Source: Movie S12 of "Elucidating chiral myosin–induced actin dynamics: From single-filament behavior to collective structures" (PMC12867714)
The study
The authors use a cell-free motility assay, in which myosin motor domains fixed to a coverslip drive actin filaments when ATP is added. The motor is myosin XI from the alga Chara corallina; the actin is from chicken muscle. They study how single filaments move and how many filaments behave together at high density.

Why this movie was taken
It is one of a pair of collision examples, filmed once rings of actin (actin chiral rings, ACRs) were present. Here a filament approaches a ring from the same direction as the ring's rotation. Grey/white is fluorescently labelled actin; most actin is unlabelled, and little labelled actin was used so that single filaments can be followed. Single panel, viewed from the objective (myosin) side, after an opening title card. The red circle probably marks the filament followed; the paper does not explain it. Real-time playback; a clock is printed at top right, apparently hours:minutes:seconds plus tenths. Scale bar 10 µm.

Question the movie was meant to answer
What happens to a filament, and to its direction of movement, when it meets a ring from this side?

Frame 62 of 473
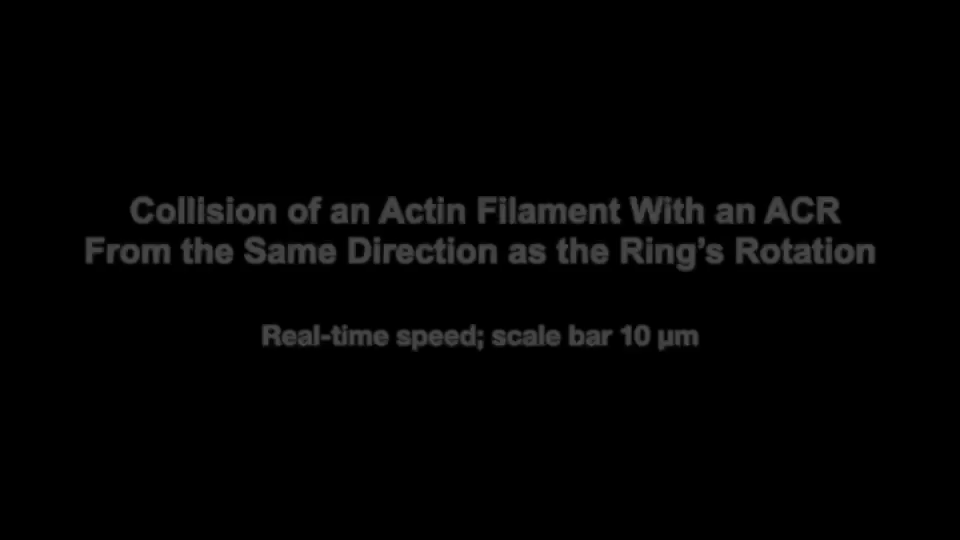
The system here is stripped down to two proteins and a fuel. Myosin XI motor domains from *Chara*, fixed to the coverslip, bind actin, hydrolyse ATP and swing in repeated power strokes. Because the motors cannot move, the actin filaments glide instead. Plus-end-directed myosins like this one push each filament with its pointed end leading, so a filament's polarity sets its direction of travel. In *Chara* cells, this very fast class of motor drives cytoplasmic streaming.

At high density, filaments touch, deflect and align with one another, and here they have built actin chiral rings (ACRs), in which filaments circulate with a shared handedness. That handedness probably originates in a small sideways bias as the motors propel each filament. Most actin is unlabelled, so a visible filament will be a sparse tracer in a crowd, and dark areas need not be empty.

The movie asks what happens when a filament meets a ring while travelling with its rotation: does it join, get deflected or cross? Alignment with the flow would be my guess, since little reorientation is needed.

No actin is visible yet, only a title card fading in, so neither the ring's rotation nor the filament's approach can be judged.

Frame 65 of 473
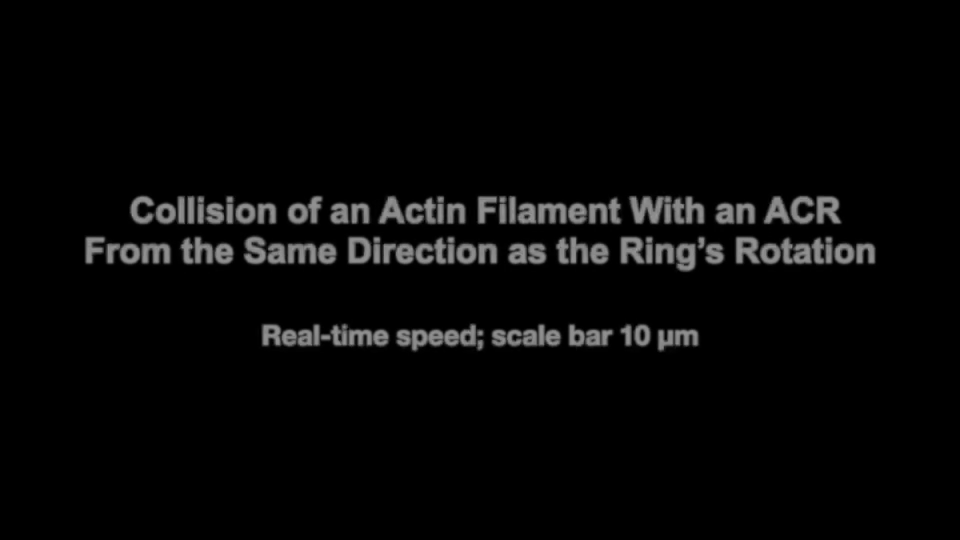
Neither the actin nor the myosin can be read yet: the title card is still brightening and no filament or ring is in view, so this interval says nothing about the collision.

Its one useful detail is that playback is in real time. In other assays, the cloned *Chara corallina* myosin XI moves actin at about 20 µm/s, while streaming in *Chara* cells reaches about 70 µm/s, ten times the speed of fast skeletal muscle myosin [PMC8872768]. If the motors here work at anything like 20 µm/s, a filament would cover the 10 µm scale bar in about half a second. The encounter with the ring would then probably be brief, and any turn or alignment would have to be judged over closely spaced frames.

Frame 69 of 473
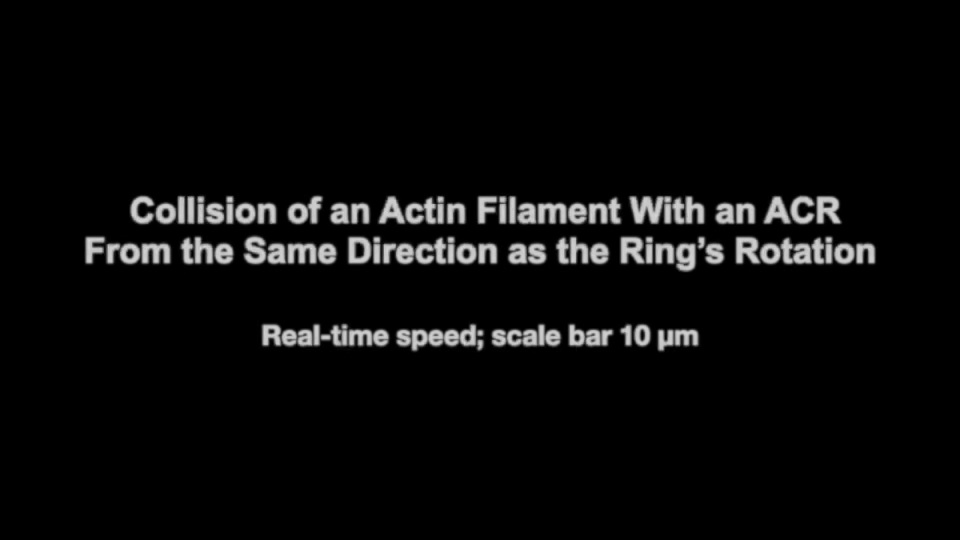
The actin and myosin are still out of view behind the brightening title card, so this interval adds no evidence about the ring, the filament or their meeting.

The card's wording does set up a useful test. A ring's rotation is the summed travel of many filaments, each going the way its own polarity dictates. A newcomer moving with that rotation should therefore meet filaments whose polarity roughly matches its own, and the motors beneath would drive all of them the same way. If contact steers filaments, this one should bend only slightly and then follow the ring's curve. If it instead crosses over the ring or leaves on its original heading, contact between filaments is probably too weak to redirect a filament held by many motors. Both outcomes remain open until the actin appears.

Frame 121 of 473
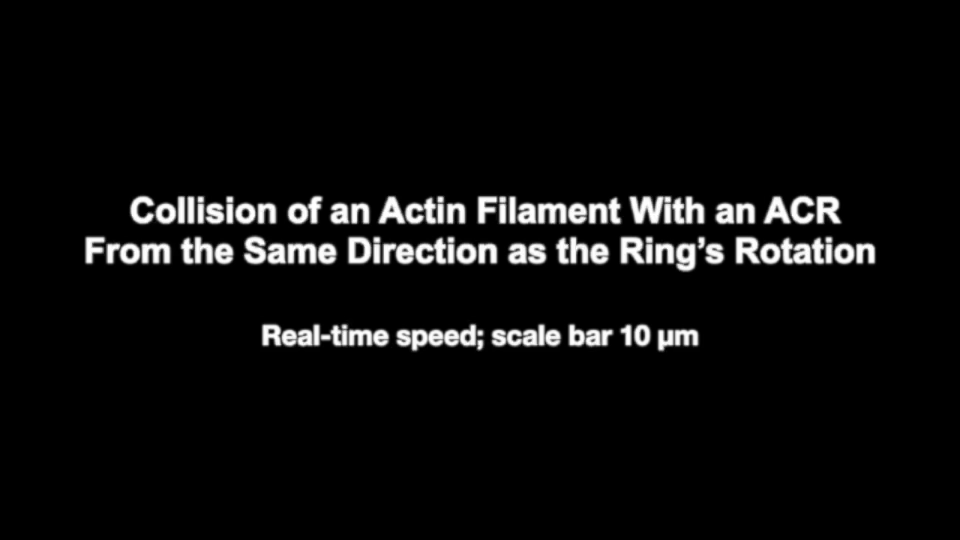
The actin and myosin remain out of view: the title card reaches full brightness and then holds steady, so nothing has been learned yet about the ring or the filament.

One caution for the test I set out earlier: following the ring's curve would not by itself prove that contact steers the filament. If single filaments already veer to one side as the motors propel them, as I guessed for the origin of the rings' handedness, a filament could curve the same way without being guided by its neighbours. A heading that changes at the moment of contact, followed by travel along the ring at its radius, would point to steering by the crowd. A bend that began well before contact would fit the filament's own bias better, although unlabelled neighbours could also deflect it early.

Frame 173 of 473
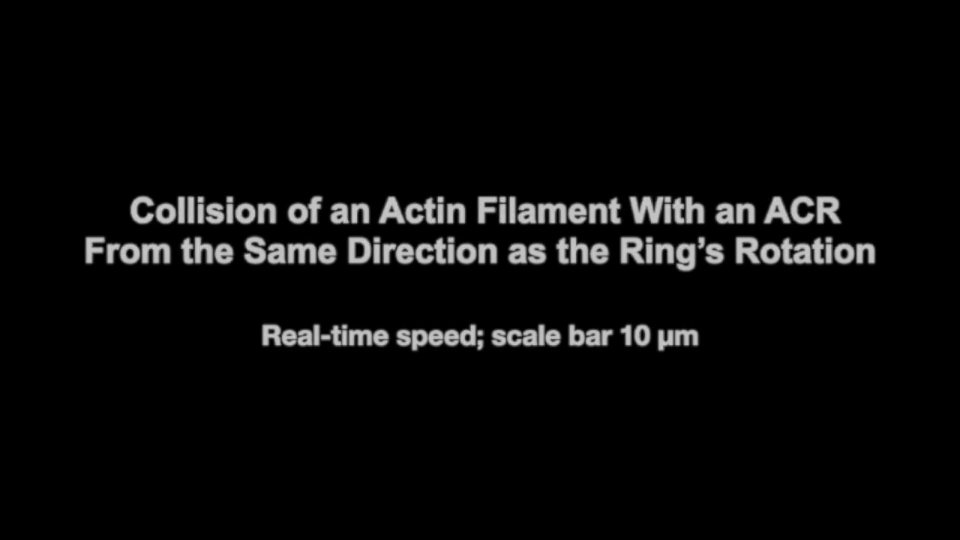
The actin and myosin are still out of view: the title card holds and then starts to dim, so this interval adds no evidence about the ring, the filament or their meeting.

When the actin appears, the ring's direction of rotation has to be read first, from labelled filaments circulating within it. The view is from the myosin side, so a clockwise ring here would look counterclockwise from the solution side. My polarity argument also assumes that nearly all filaments in the ring travel the same way; any tracer moving against the rest would weaken it.

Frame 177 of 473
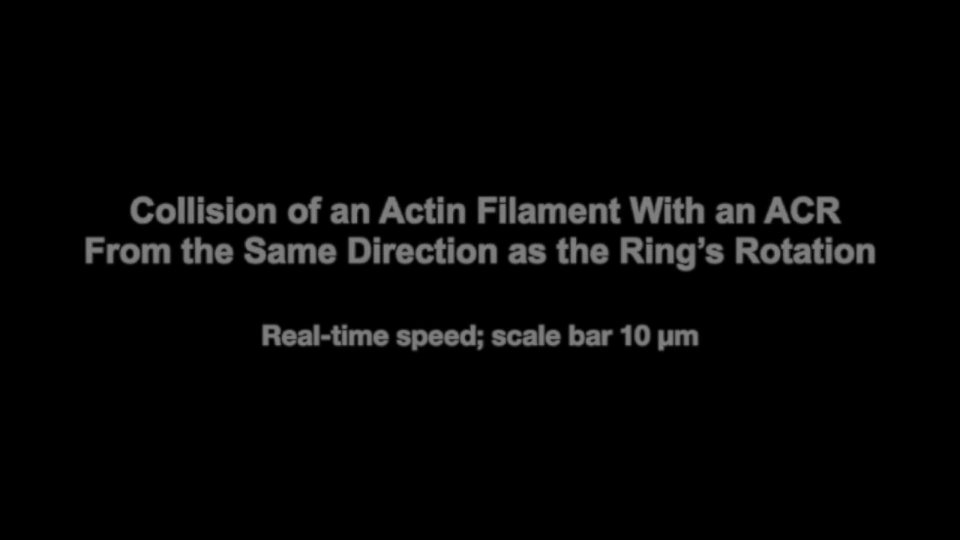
The actin and myosin remain out of view while the title card dims further, so this interval gives no evidence about the ring, the filament or their meeting.

When the filament does appear, its leading tip will be the part to watch. In other gliding assays, only the short stretch ahead of the front-most bound motor is free to swing, and the rest of the filament, held by motors along its length, follows the path the tip has taken. If the ring steers the newcomer, the bend should therefore probably start at the tip and the body should thread through the same curve. If the whole filament shifted sideways at once, that would suggest the motors hold it loosely and its neighbours can push it bodily.

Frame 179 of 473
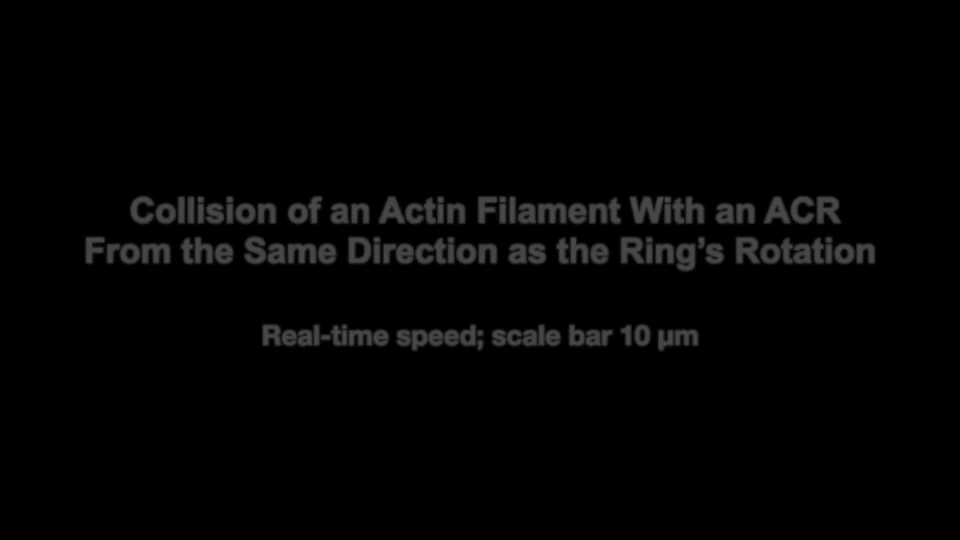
The actin and myosin are still out of view as the title card fades almost to black, so this interval adds nothing about how the filament meets the ring.

A limit on what one collision can show is worth setting before the actin appears. Even if the filament follows the ring, this movie alone could not say whether the shared direction of travel matters, because a ring might align newcomers from either side. That needs the companion example, in which the filament presumably arrives against the rotation. What this movie can show is whether the newcomer keeps its direction of travel and how long it stays with the ring. A filament that stays for much of a turn has probably been captured, while one that soon leaves at a tangent was only deflected.

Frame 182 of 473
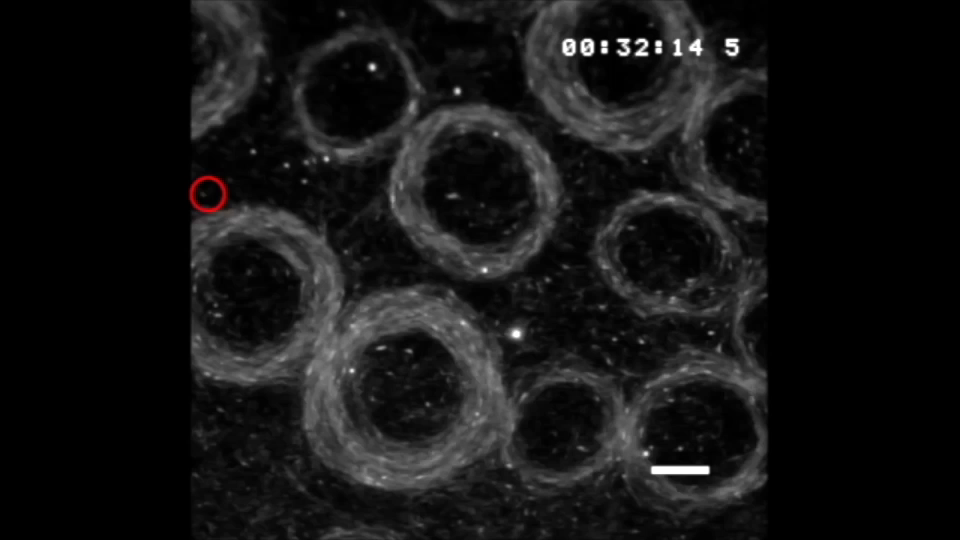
The actin has already organised into a field of chiral rings: several closed bands about 25–35 µm across, some touching, from roughly 3 µm thick to about 7 µm in the thickest. Streaks within the bands run along the circumference, as expected if neighbouring filaments align and the motors drive them around a shared curve. The differing thicknesses probably reflect how many filaments each ring holds. Short labelled filaments also lie scattered inside and between the rings, so not all actin is incorporated.

The circled filament, a faint speck, lies just outside the ring at the left edge of the field, probably the one it will meet. This single view shows neither its heading nor the ring's rotation.

If touching rings share a handedness, their filaments must run in opposite directions where they meet. My tip-first bending test may prove hard, because the filament is barely longer than a dot; if so, its path will have to serve instead.

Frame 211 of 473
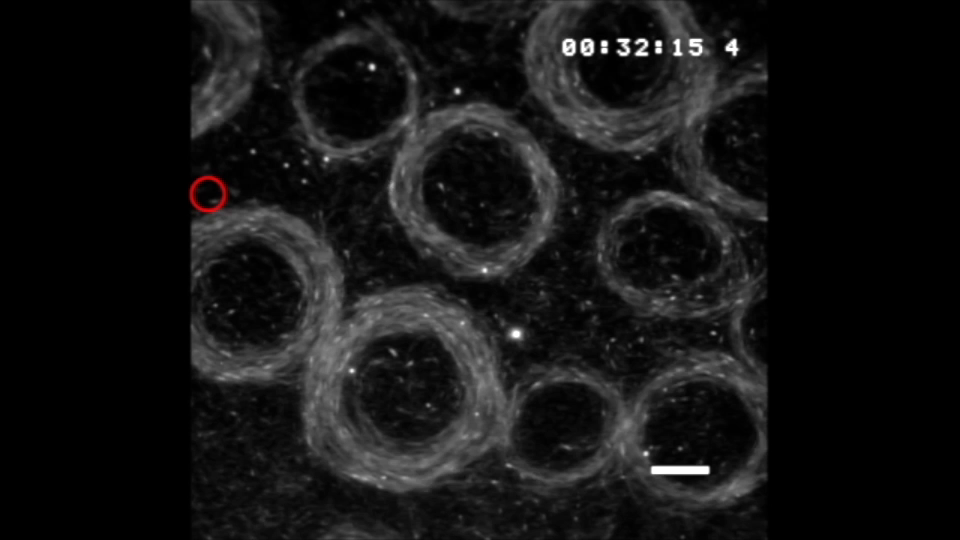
The myosins carry the circled filament toward the target ring: it glides about 2.4 µm in 0.97 s, roughly 2.5 µm/s, and its heading flattens from steeply toward the band to nearly along its rim. It stays just outside the band, without visible contact. That flattening is a counterclockwise turn, so unlabelled actin near the rim is probably already deflecting it.

The ring's rotation can now be read. Labelled streaks in the target band, and in the other rings, mostly move clockwise at about 2–3 µm/s, with a few running the other way. The newcomer's approach therefore does match the flow it is about to meet.

Single filaments curve clockwise too, even away from the thick bands. In the middle ring's hollow, a labelled filament glides one way and then turns clockwise, and two in the large ring touching the target ring also bend clockwise. This fits a built-in sideways bias, which the authors' movie of sparse filaments is captioned as showing.

These speeds are well below 20 µm/s, so the encounter should last seconds. The rings barely change shape or position, and the brightest specks stay put, probably stuck actin or aggregates rather than useful tracers.

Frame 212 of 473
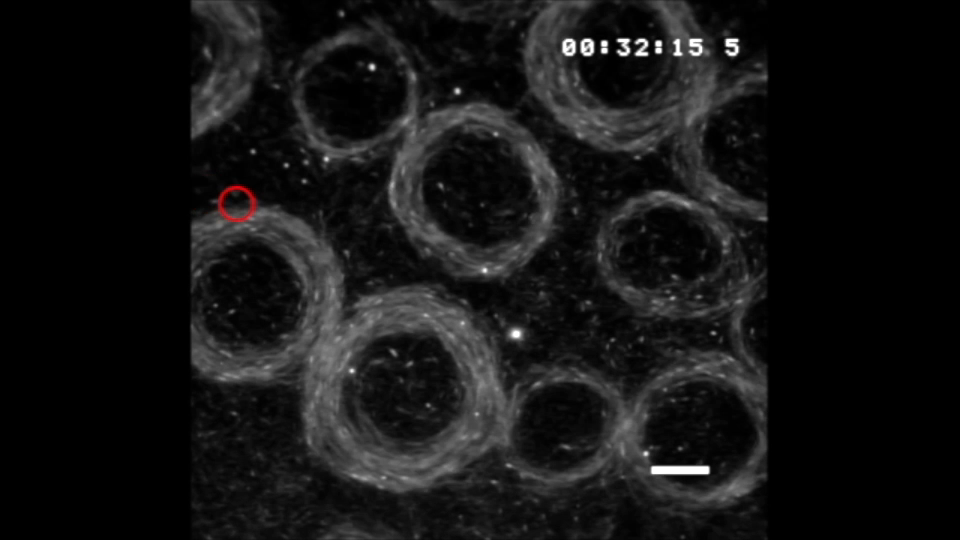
The myosins have had only 0.1 s to act, and no labelled filament is seen meeting the ring or turning. Even the clearer filaments in the ring hollows keep nearly the same positions and angles, as expected if they glide at the 2–3 µm/s estimated earlier, which would carry them only about 0.2–0.3 µm.

The red marker, by contrast, jumps about 5 µm along the target ring's outer edge. No filament moved that way, since this would require about 50 µm/s; the marker has been set down ahead of the filament. The faint speck it previously enclosed is still gliding just behind it, close to the rim. A second speck now lies inside the marker but farther from the rim, and is probably a different filament.

The followed filament has therefore kept its course, travelling in the clockwise sense along the outside of the ring. Whether it joins, deflects or crosses is still open.

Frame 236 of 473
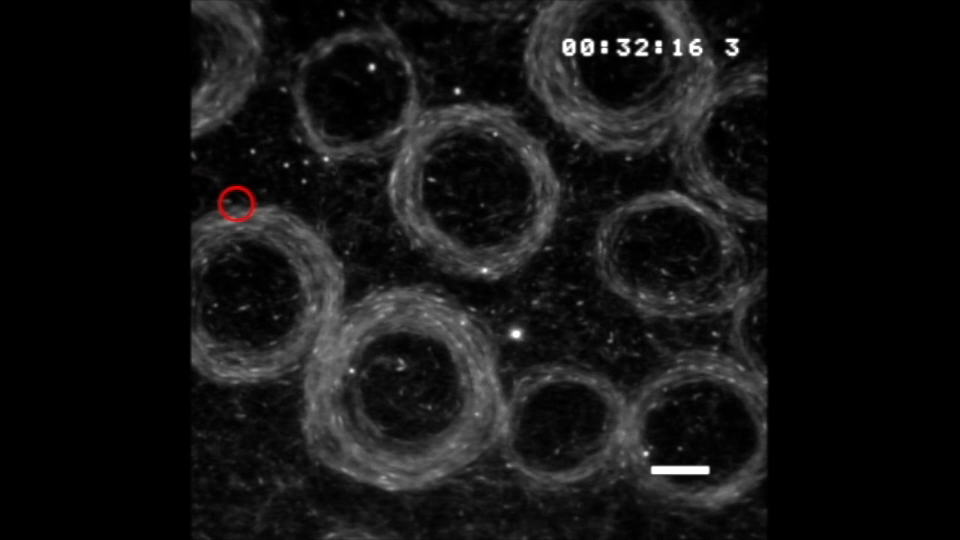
The myosins carry the circled filament parallel to the target ring's outer edge: it glides about 2.2 µm in 0.8 s, near 2.75 µm/s, and enters the stationary marker from behind. Its path runs clockwise, as the band does, while the gap to the rim narrows by under 1 µm. It has not yet joined, deflected or crossed.

In the hollow of the neighbouring large ring, two bright labelled filaments run toward each other and meet, one turning clockwise as it comes. Each covers roughly 2 µm. Along that ring's inner left edge, thin arcs separate from the main band, and in the middle ring's hollow a labelled filament swings toward the inner rim. The bands are therefore probably not sealed bundles: filaments may be peeling inward or merging, while the bands as a whole hold their outline. That would fit a ring maintained by continuous traffic and could leave its outer edge open to newcomers too.

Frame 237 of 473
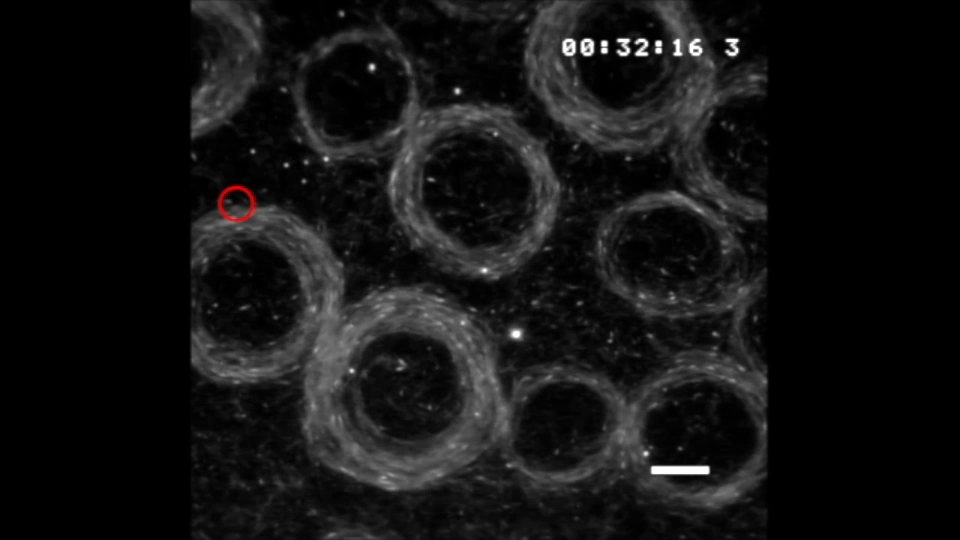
The myosins have had less than a tenth of a second to act, since the printed clock has not advanced, and the system is essentially unchanged. The two bright filaments that met in the hollow of the large ring keep their place and angle to within a few tenths of a micrometre, as do the thin arcs along its inner edge. This is compatible with gliding at 2–3 µm/s, which would carry a filament at most about 0.3 µm.

The same speed holds for the hollows, for most streaks in the bands and for the newcomer, so crowding in a ring does not visibly slow the motors.

The faint circled filament remains just outside the target ring, with no resolvable turn or contact.

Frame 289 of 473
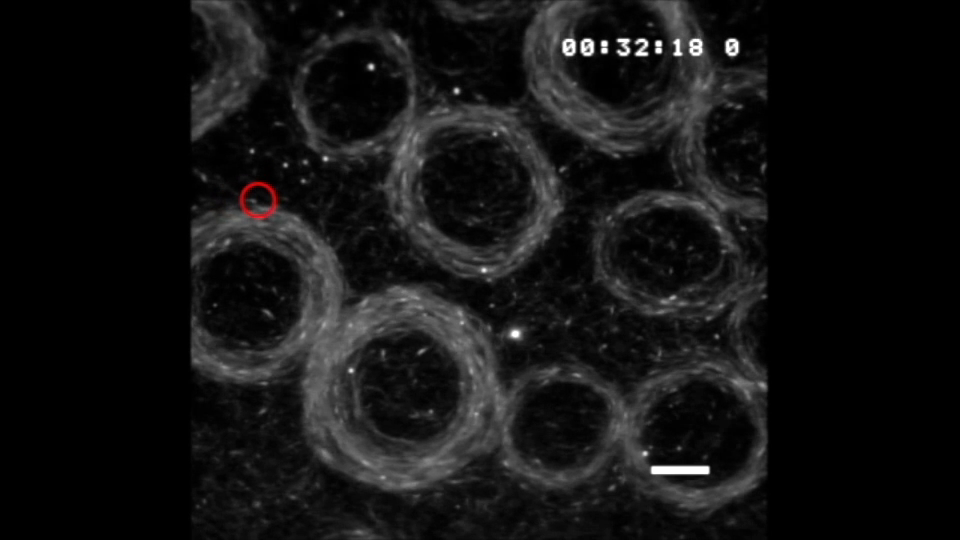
The myosins carry the circled filament along the target ring's outer rim rather than into it or away from it. It glides about 4.6 µm in 1.7 s, near 2.7 µm/s, clockwise like the band. The marker is moved about 4 µm to keep up, so the earlier jump was also a periodic repositioning. The filament is nearly parallel to the rim at the top of the ring, where going straight and following the band look almost alike. The test comes as the rim curves away.

The middle ring shows a capture from the inside. The labelled filament in its hollow runs almost head-on into the inner rim at about 32:16.6, turns clockwise there and rides along the band's inner edge. A near-perpendicular encounter can thus end in alignment with the flow.

In the large ring's hollow, the two filaments that met slide past each other in opposite directions and separate. One then bends counterclockwise and the other clockwise. Brief contact did not bind them, as expected if single encounters are weak; for muscle myosin in other assays, one collision changes direction only slightly [PMC5489493].

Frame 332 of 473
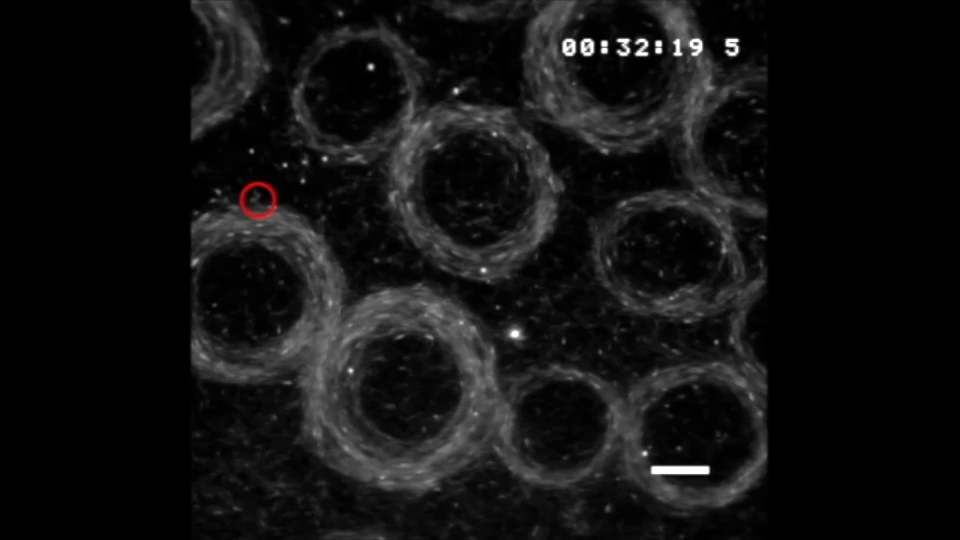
The circled filament meets the target ring and joins its outer edge. At about 32:18.1–18.4 its leading tip bends steeply into the rim with the tail trailing behind, and within half a second the filament flattens and slides clockwise along the edge. Its average speed stays near 2.5 µm/s. The dip is a clockwise turn, which its own bias or unlabelled neighbours could explain. The flattening is counterclockwise, against that bias, so contact with the aligned band is the likelier cause. A loose group of specks appears behind it, farther out, and is something else.

In the neighbouring large ring's hollow, two labelled filaments reach the inner rim and behave differently. One glides clockwise along the top of the hollow at about 3 µm/s. The other steepens, bends into a hook near the rim and then lies along it, having turned counterclockwise. Its leading part was probably deflected on contact while motors held the rest. It now runs against the ring's flow, so contact can align a filament either way, probably according to the angle at which it arrives.

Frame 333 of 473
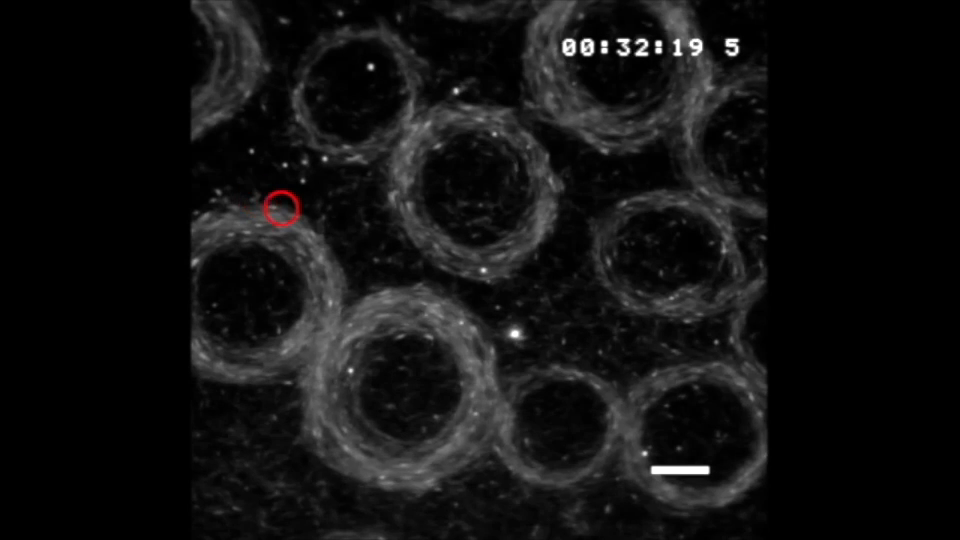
The myosins have had under a tenth of a second to act and the printed clock has not advanced, so the rings and the filaments in their hollows are essentially unchanged. The marker moves about 4 µm clockwise along the target ring and slightly inward, far too fast for gliding, so this is another repositioning.

It now straddles the ring's outer edge, and the followed filament lies within it as a short streak nearly parallel to the rim, in step with the filaments beside it. The loose group of specks stays behind outside the band.

The newcomer has therefore reached the band's margin, and aligned there, still travelling in its original clockwise sense. Whether it is held remains to be tested: it must keep following the rim as it curves downward, rather than leave at a tangent.

